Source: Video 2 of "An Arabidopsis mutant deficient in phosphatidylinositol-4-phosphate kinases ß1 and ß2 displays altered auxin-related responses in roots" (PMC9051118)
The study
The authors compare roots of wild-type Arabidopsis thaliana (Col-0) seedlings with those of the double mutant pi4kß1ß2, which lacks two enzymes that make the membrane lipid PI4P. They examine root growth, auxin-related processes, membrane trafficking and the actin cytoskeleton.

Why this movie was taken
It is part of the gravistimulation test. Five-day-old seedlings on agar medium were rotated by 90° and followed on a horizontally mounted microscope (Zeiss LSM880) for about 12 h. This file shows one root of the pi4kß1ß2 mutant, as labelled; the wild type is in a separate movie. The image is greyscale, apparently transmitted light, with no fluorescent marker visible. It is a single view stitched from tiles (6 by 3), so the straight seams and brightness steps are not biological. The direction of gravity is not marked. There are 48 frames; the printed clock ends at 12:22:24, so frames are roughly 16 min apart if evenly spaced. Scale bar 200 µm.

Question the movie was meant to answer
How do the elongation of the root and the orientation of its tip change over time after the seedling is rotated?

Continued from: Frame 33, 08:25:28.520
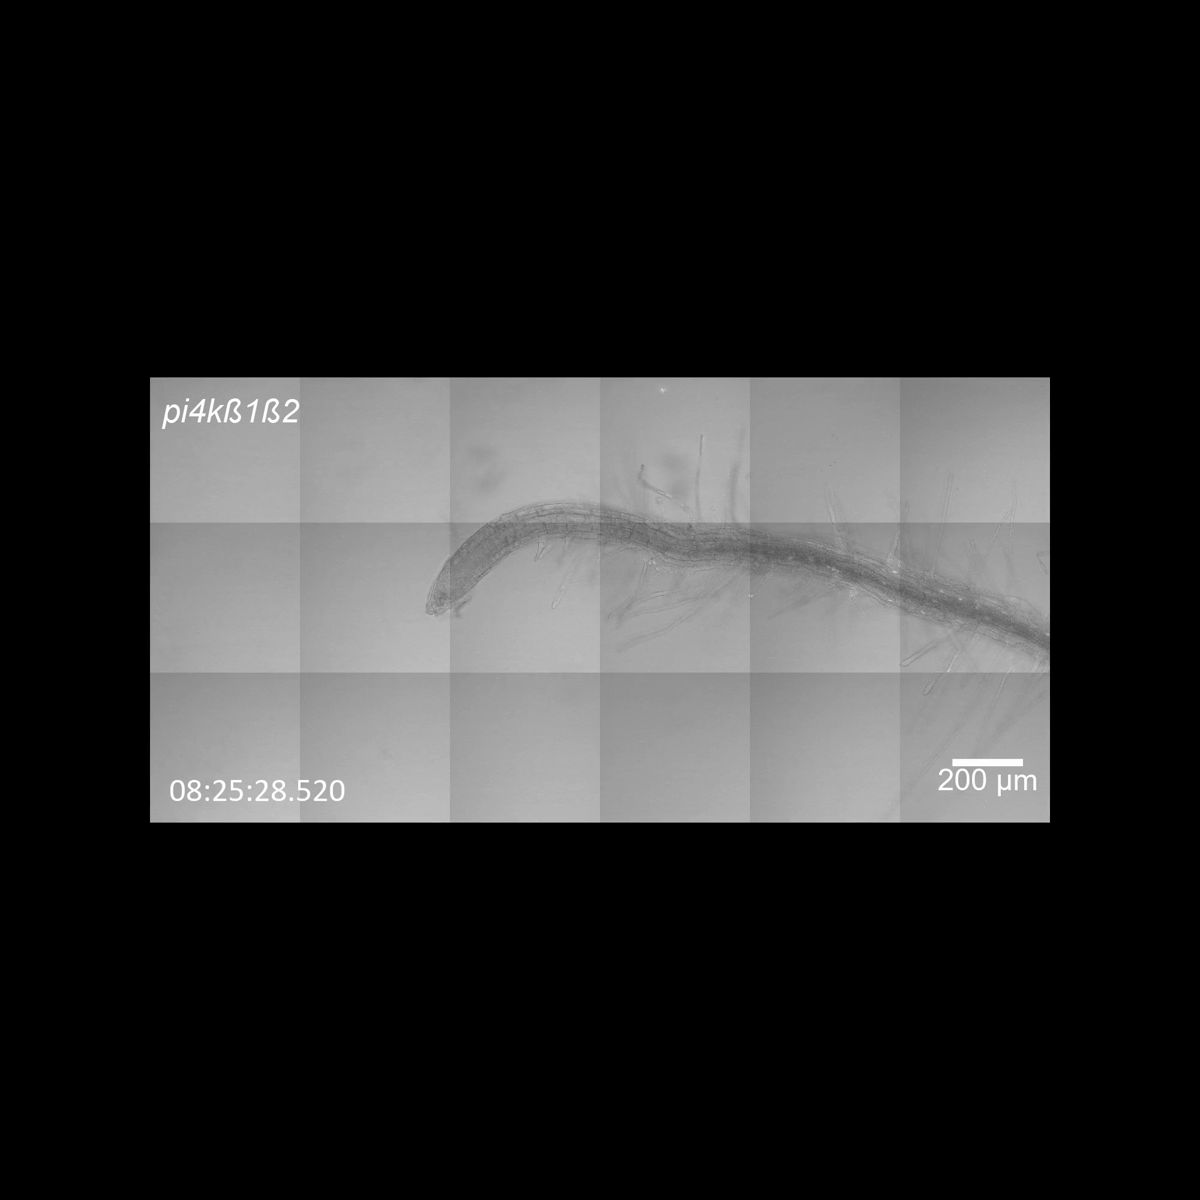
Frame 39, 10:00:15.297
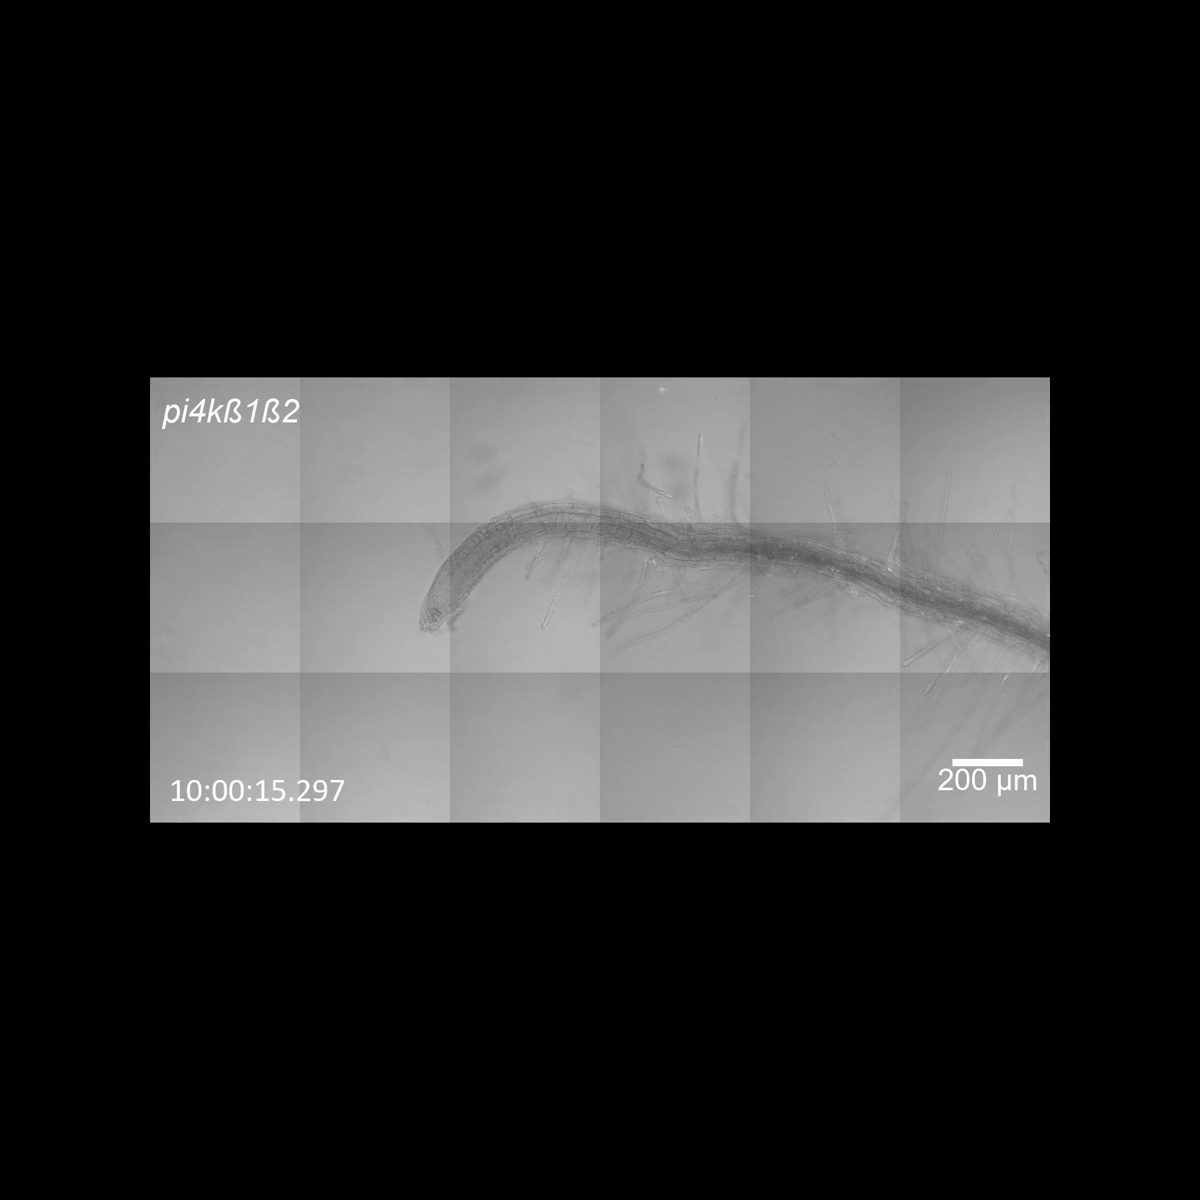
The root keeps turning slowly, and its apex now points about 60° away from its original line. Over 95 min the cap moves about 45-50 µm toward the lower side of the view but only 15-20 µm along the original axis, while the apex turns perhaps another 5-6°. The regular steps give a little over 30 µm per hour, so elongation is nearly steady. The rotation is only slightly slower than before the last short step. Some flank growth difference therefore probably persists near the apex, while the unmoving crest indicates that the older curve has matured.

On the concave flank, the two young hairs extend by roughly 50-60 µm, so tip growth continues at under a micrometre per minute. No clearly newer hair emerges nearer the apex on that flank, but the convex flank carries a small outgrowth nearly opposite, and blurred hairs rise from the crest of the arc, so both sides are still forming hairs. After ten hours the response remains incomplete if gravity points perpendicular to the starting axis, but whether this is mutant-specific cannot be told from this root alone.

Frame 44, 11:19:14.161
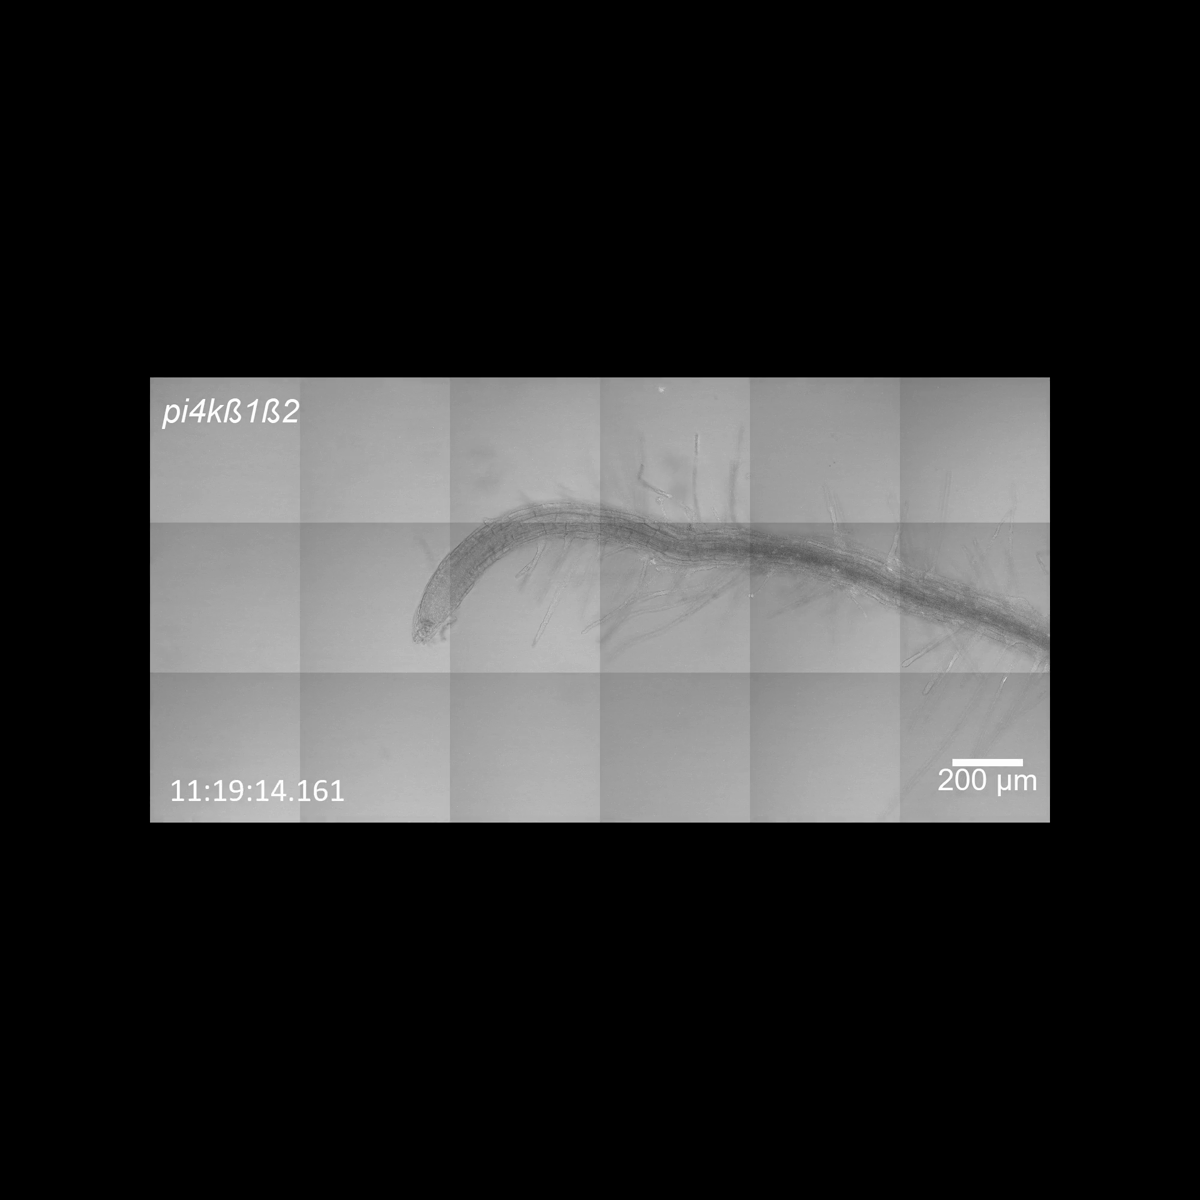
The root is still elongating, but its turning has slowed, so the apex is now growing mostly along its own axis. Over 79 min the cap moves about 30-35 µm toward the lower side of the view and 20-25 µm along the original axis, in small regular steps. That is roughly 30 µm per hour, about the same as just before. Its path runs nearly in line with the apex, which gains only about 2° and still lies roughly 60° from its starting line. The flanks near the tip are therefore probably elongating more equally, perhaps because the auxin asymmetry has weakened, though neither is visible directly.

The longest hair on the concave flank extends by about 50-60 µm, so tip growth stays active, and the outgrowth on the convex flank lengthens into a short hair. The crest of the arc holds its place. Slow growth alone could hide a small continuing turn.

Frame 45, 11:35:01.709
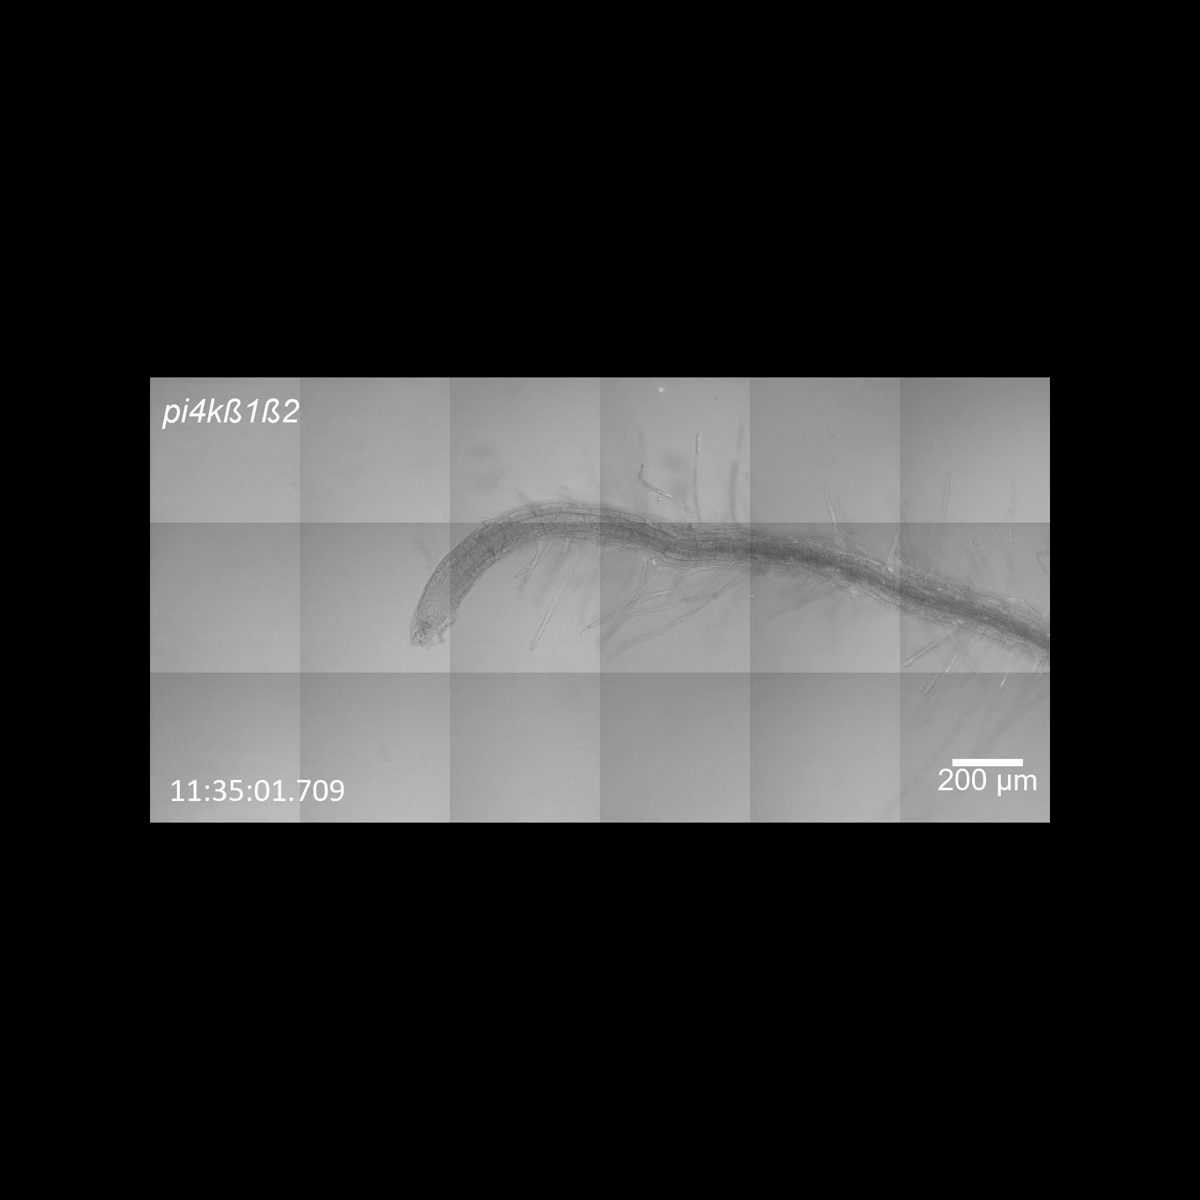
The root is still creeping forward along its curved path, with no resolvable new turn in this single 16-min step. The cap advances by a little under 10 µm, mostly toward the lower side of the view, consistent with the recent pace of roughly 30 µm per hour. Elongation has therefore slowed at most modestly and has not stopped. The apex keeps about the same angle, roughly 60° from its starting line. That fits the idea that the two flanks are now elongating almost equally, but a turn of a degree or two would be lost in measurement error, so this step adds little support.

The longest hair on the concave flank extends by about 10 µm, in line with its earlier slow tip growth. The crest of the arc and the kinked mature root stay put, so axial growth remains confined to cells nearer the apex. Changed sharpness in the epidermis and stele is probably a focus shift.

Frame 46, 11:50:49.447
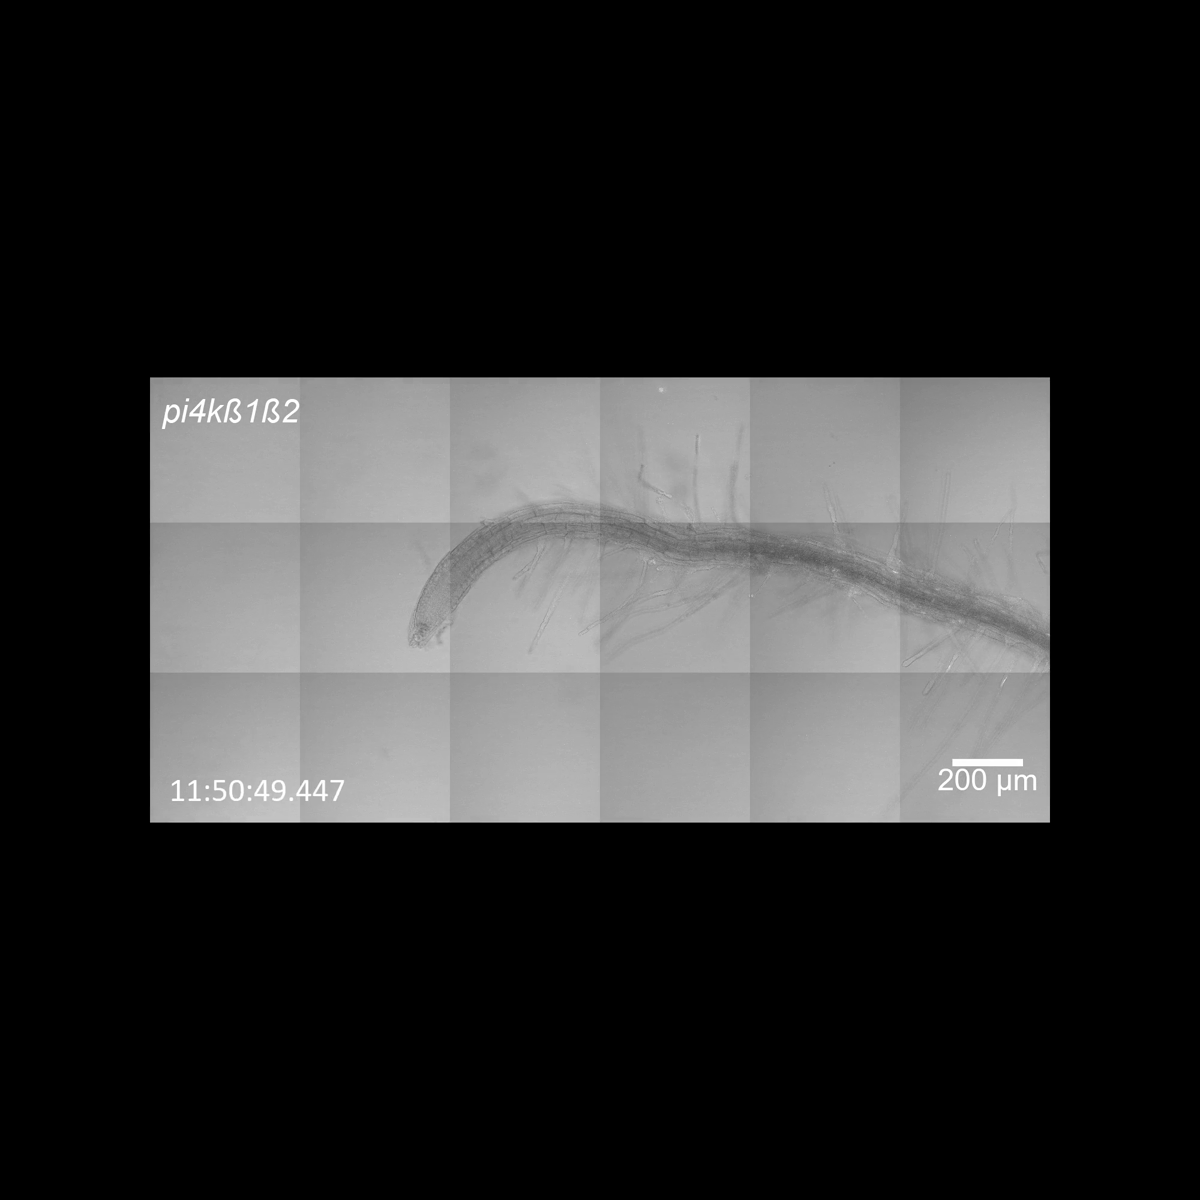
The root is still extending slowly along its established line, and this 16-min step brings no resolvable new turn. The cap advances by a little under 10 µm, mostly toward the lower side of the view, so elongation remains near 30 µm per hour. The apex keeps its angle of roughly 60° from the starting axis. Two short steps without measurable rotation are consistent with the flanks elongating nearly equally, but a slow turn of a few degrees per hour would still be hidden.

The longest hair on the concave flank lengthens by about as much as the cap advances, so its tip growth also continues, while the older hairs, the crest of the arc and the kinked mature root stay put. Cell expansion thus persists in the apex and the young hair. If the turn has stopped, the likelier cause is a weakened growth difference between the flanks, not a general arrest of growth; any matching change in auxin remains a guess.

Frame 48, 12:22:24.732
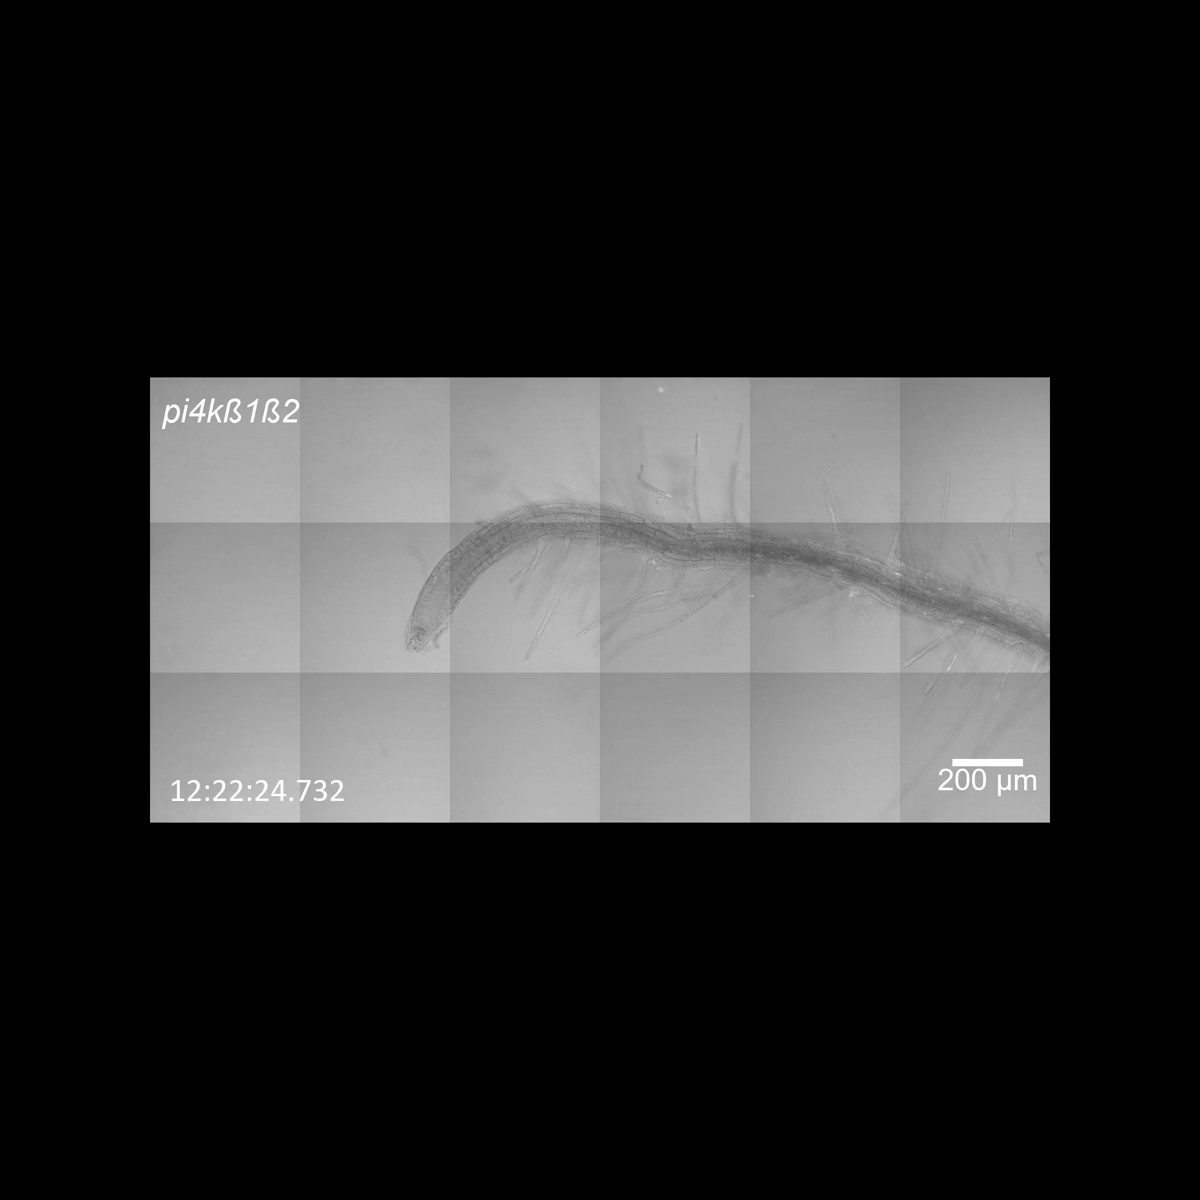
The root ends the recording still elongating slowly, with its turn unfinished if gravity lies perpendicular to the starting axis. Over the last 32 min the cap advances about 14 µm in two small steps, roughly 25-30 µm per hour, nearly in line with the apex. Its angle stays near 60°, so the flanks are probably elongating almost equally, though a slow turn could be missed. The longest hair on the concave flank extends by about 20 µm, while the crest of the arc and the mature root stay fixed.

Over 12 h the cap has travelled just under 0.5 mm, with most turning between about 2 and 10 h. In other work, wild-type roots commonly elongate severalfold faster and turn substantially within several hours. This mutant therefore retains a directional response, but one probably limited by slow elongation, by weakened auxin asymmetry through impaired carrier trafficking, or by both. The movie cannot separate these; a matched wild type and auxin reporters could help.

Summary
An Arabidopsis root grows as cells leaving the meristem elongate behind the cap. Elsewhere, settling statoliths and redistributed auxin are known to make one flank elongate faster; neither can be followed here.

This *pi4kß1ß2* root began nearly straight. Over the first 79 min its cap advanced about 50 µm while the apex turned about 6°. A gentle curve was probable by 1:50 and clear by 3:25, then deepened as the convex flank outgrew the concave one. The apex had turned roughly 45° by 6:35 and 60° by 10:00, and gained only about 3° more by 12:22.

Elongation fell gently, from about 37 µm per hour in the first 5 h to about 30 after 10 h, without stopping. The older arc and mature root stayed in place, so only cells nearer the apex lengthened the root. New root hairs kept emerging about 350-400 µm behind the tip on both flanks: by 1:18 on each side, from about 5:30 on the concave flank, and by 8:09 on the convex one.

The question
The movie answers clearly for this root, and only partly for the genotype. The cap travelled just under 0.5 mm in 12.4 h. Its tip turned at about 4° per hour until 1:50, about 8° per hour until 6:35, 4° per hour until 10:00 and 1° per hour after that, ending a little over 60° from its starting axis. It therefore elongates and makes a sustained directional turn, most likely gravitropic.

In the paper's wild-type movie, one root advances about 190 µm per hour, some five times faster. It has turned about 24° by 1:50, when this root had turned 8°, and about 55° by 5:00, a turn this root needed about 8.5 h to make. The wild-type root then holds its heading. So this mutant root is slower in both growth and turning, but ends with a similar total turn. Gravity is unmarked, and one root of each genotype cannot show what the missing kinases contribute.

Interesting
1. The turn is strong relative to growth. With a root about 105 µm wide, turning just over 60° needs roughly 115 µm more elongation on the convex flank, about a quarter of all the growth. The wild-type root, about 150 µm wide, made its 55° turn during about 1 mm of growth, a proportion nearer 15%. Slow bending may thus mainly reflect slow elongation, with flank asymmetry retained. Confidence is moderate: one root each, and the wild-type root crosses an air pocket. Turning per unit elongation in many roots, alongside an auxin reporter, would test it.

2. Turning faded while growth continued. The wild-type root also stopped turning short of a right angle, at a similar heading, so the mutant may have neared the normal final direction rather than lost its auxin asymmetry early. Imaging stress is another possibility. Confidence is low to moderate. Marking gravity, re-rotating late and including unrotated imaged controls would separate these.

3. Hairs emerged much nearer the tip than in the wild-type root, where they first show roughly 0.85 mm back at 5:00. A shorter growth zone would by itself slow elongation. The longest hair grew at about 0.6 µm per minute, against averages of 1.3-1.5 in wild-type roots elsewhere (PMC3792037), as expected if impaired trafficking slows tip growth. Confidence is moderate for the short zone and low for the cause. Cell-length profiles and complemented lines would help.

